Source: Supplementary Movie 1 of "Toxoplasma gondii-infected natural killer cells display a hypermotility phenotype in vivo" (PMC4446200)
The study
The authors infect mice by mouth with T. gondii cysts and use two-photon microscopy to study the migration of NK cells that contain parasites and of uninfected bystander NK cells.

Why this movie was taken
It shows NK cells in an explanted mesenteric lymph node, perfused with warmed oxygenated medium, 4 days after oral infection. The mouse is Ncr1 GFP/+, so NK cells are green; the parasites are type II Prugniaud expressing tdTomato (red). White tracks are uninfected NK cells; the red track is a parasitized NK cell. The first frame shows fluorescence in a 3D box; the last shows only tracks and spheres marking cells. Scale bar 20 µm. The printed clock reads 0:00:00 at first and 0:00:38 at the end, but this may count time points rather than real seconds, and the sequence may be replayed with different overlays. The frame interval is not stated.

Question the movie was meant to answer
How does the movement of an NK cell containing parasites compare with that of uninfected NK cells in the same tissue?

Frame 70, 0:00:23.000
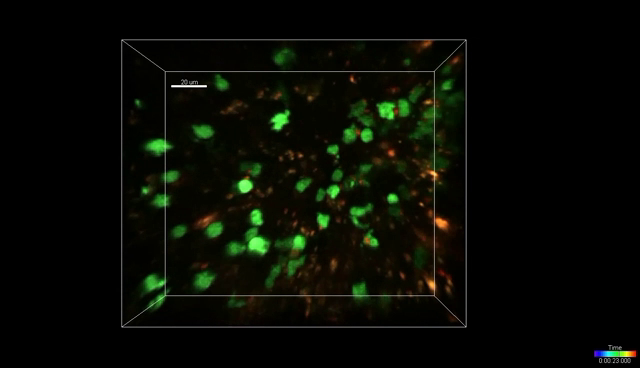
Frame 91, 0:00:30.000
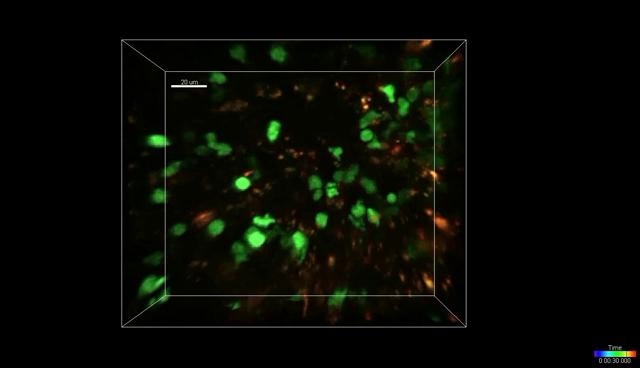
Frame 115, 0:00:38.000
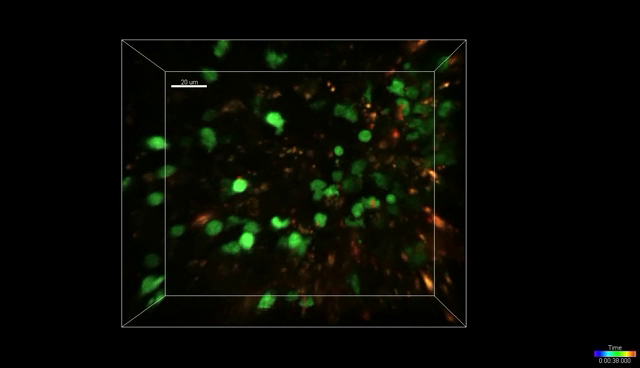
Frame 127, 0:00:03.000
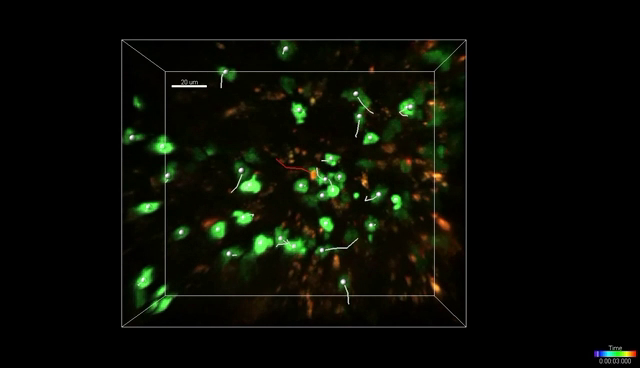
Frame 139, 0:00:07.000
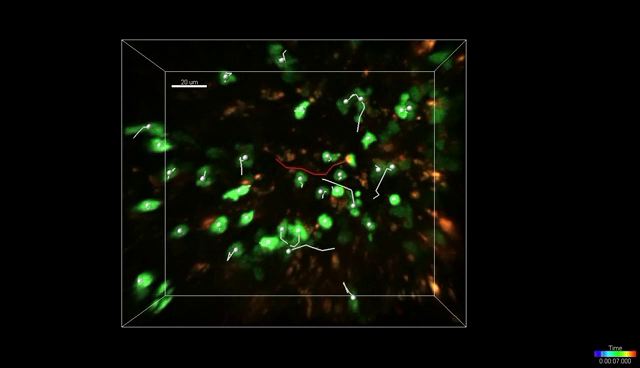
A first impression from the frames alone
Carrier body and tdTomato cargo separate by about 8 µm across a neighbour: the cell stretches over it, or the parasite briefly changes association. Seen: at time point 33 (frames 100 and 219) the tdTomato body lies on one side of the uninfected neighbour while the authors' track already sits in a GFP lobe on the other side. The body rejoins that side a time point later. In the track-only pass the infected sphere cannot be seen at time point 31 (frame 329), as if it were behind the neighbour's marker or missing. Inference: the carrier may squeeze under or over the neighbour with the vacuole as the last part to pass, because a vacuole is stiff, bulky cargo. A track swap or a temporary hand-over of the parasite is also possible. If the first holds, a parasite would be a passive load that limits passage through tight gaps.

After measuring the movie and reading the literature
Parasite and tracked host-cell marker briefly part
At one time point of 39, while one infected immune cell overlaps a nearly still neighbour, the red parasite lies about 7 µm from where the authors marked its host cell; it had been beside the marker one time point earlier, so it is not simply cargo dragging behind, and the movie cannot show what joins parasite and cell at that moment.

The test that would decide this, whether GFP joins the lobe to the parasite in single z-planes, cannot be run: only a projected view is published. What follows is one event in one infected NK cell.

The carrier works round a nearly still, uninfected NK cell late in the movie. At tp33 (frames 100, 219, 334) the red parasite is 13 px, about 7.4 µm, from the authors' marker. At the other 37 measurable time points the gap is at most 4.5 px, once a separate red object that caught the peak finder at tp26-27 is set aside. Drift is at most 0.1 px. The observation is therefore real. The 'missing' sphere at tp31 is only covered by the neighbour's marker; the parasite is visible.

The mechanical story fails in this event. Cargo that passes last should stay behind until the cell has crossed. The body was already beside the marker at tp32, went back 6.7 µm at tp33, and came forward 8.7 µm at tp34. Stiffness, squeezing and limited passage were not tested by anything here.

Whose GFP is the lobe? That position is dark at 14 of 14 time points in tp22-32 and tp36-38 and bright only at tp33-35, when the carrier is there. So the lobe is probably the carrier and the marker probably right. But the same test counts against an easy stretched-cell answer: the right rim, where the parasite lies, has no GFP beyond neighbour level at tp33 (25, against 126 when the carrier was there at tp31). The span from lobe tip to body, 19 px, also exceeds the 8-14 px of 16 isolated-carrier time points. The absence of a GFP gap between lobe and neighbour would follow from overlap alone.

I keep a draped carrier with the parasite in a thin, dim part as most likely (45%), below certainty. A mis-assigned marker (15%), a second red object (15%; about 0.2% per time point by density), projection or scan timing (10%) and hand-over or an outside parasite (10%) remain.

The paper does not mention this. Figure 1d stills stop at 12:30, before tp33 (about 16:30 by my inferred interval), though the track panel contains it; Figure 2, Supplementary Figure 1 and Movie 2 cannot show it. Vacuoles distorted in moving carriers are reported in brain (PMC9765297). What is left as new is one unexplained time point: a real but minor observation that needs the raw stack.

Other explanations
1. Mis-assigned marker, the carrier having swung to the right rim with its parasite (about 15%). For: steps of 7-9 µm per tp are common for this body; the neighbour occupied the left position itself at tp20-21. Against: no extra GFP at the rim, and the lobe continues into the carrier at tp34.
2. A second red object passes while the true body is lost (about 15%). For: the rim body has little GFP of its own; 13 red objects brighter than 80 appear at a single tp in 37 tps over 51,750 px2; one stood within 19 px of the sphere at tp26-27. Against: that density gives about 0.2% per tp within 10 px, and the true body must vanish at the same tp though it stays visible in overlap at tp31.
3. Projection or z-scan timing (about 10%). For: depth is lost. Against: the tp33 position is not on the way from tp32 to tp34; drift is excluded.
4. Temporary hand-over to the neighbour, or a parasite outside both cells (about 10%). For: body on the neighbour's edge with carrier GFP elsewhere. Against: exit and return within 60 s; no membrane or depth information.
About 5% is left for causes not considered.

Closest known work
PMC9765297 (opened at passages), nearest: two-photon imaging in brain; vacuoles in infected cells 'often became highly distorted during transport', taken as navigation of dense tissue. Same: cargo rearranges inside moving carriers. Left as new: only one time point in an NK cell in lymph node with body and marker on opposite sides of a neighbour.
PMC4583262 (opened at passages): infected dendritic cells rounded and amoeboid in collagen; differs: in vitro, no vacuole position in the passages read.
PMC5901034 (opened at passages): same group; parasitized NK cells do not aid spread to brain; NK cells acquire parasites from infected dendritic cells. Differs: nothing on body position.
PMC7390642 (opened at passages): zebrafish Toxoplasma-macrophage imaging; nothing relevant in the passages returned.
PMC4796365 (abstract only): nucleus limits dendritic-cell passage through constrictions.
PMC1988836 (abstract only): Cryptococcus transfer between macrophages; bears only on hand-over.

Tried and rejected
Drift. Missing parasite at tp31: only its sphere is covered. Apparent separations at tp26-27: another red object. GFP gap test at tp33: no gap but not decisive. GFP round the body at the right rim: not raised, against my first reading, so I lowered it and the mis-marked rival. Body-to-edge span at tp33 exceeds the isolated range. First crops were of the wrong cell. No direct paper found on vacuoles hindering squeezing.

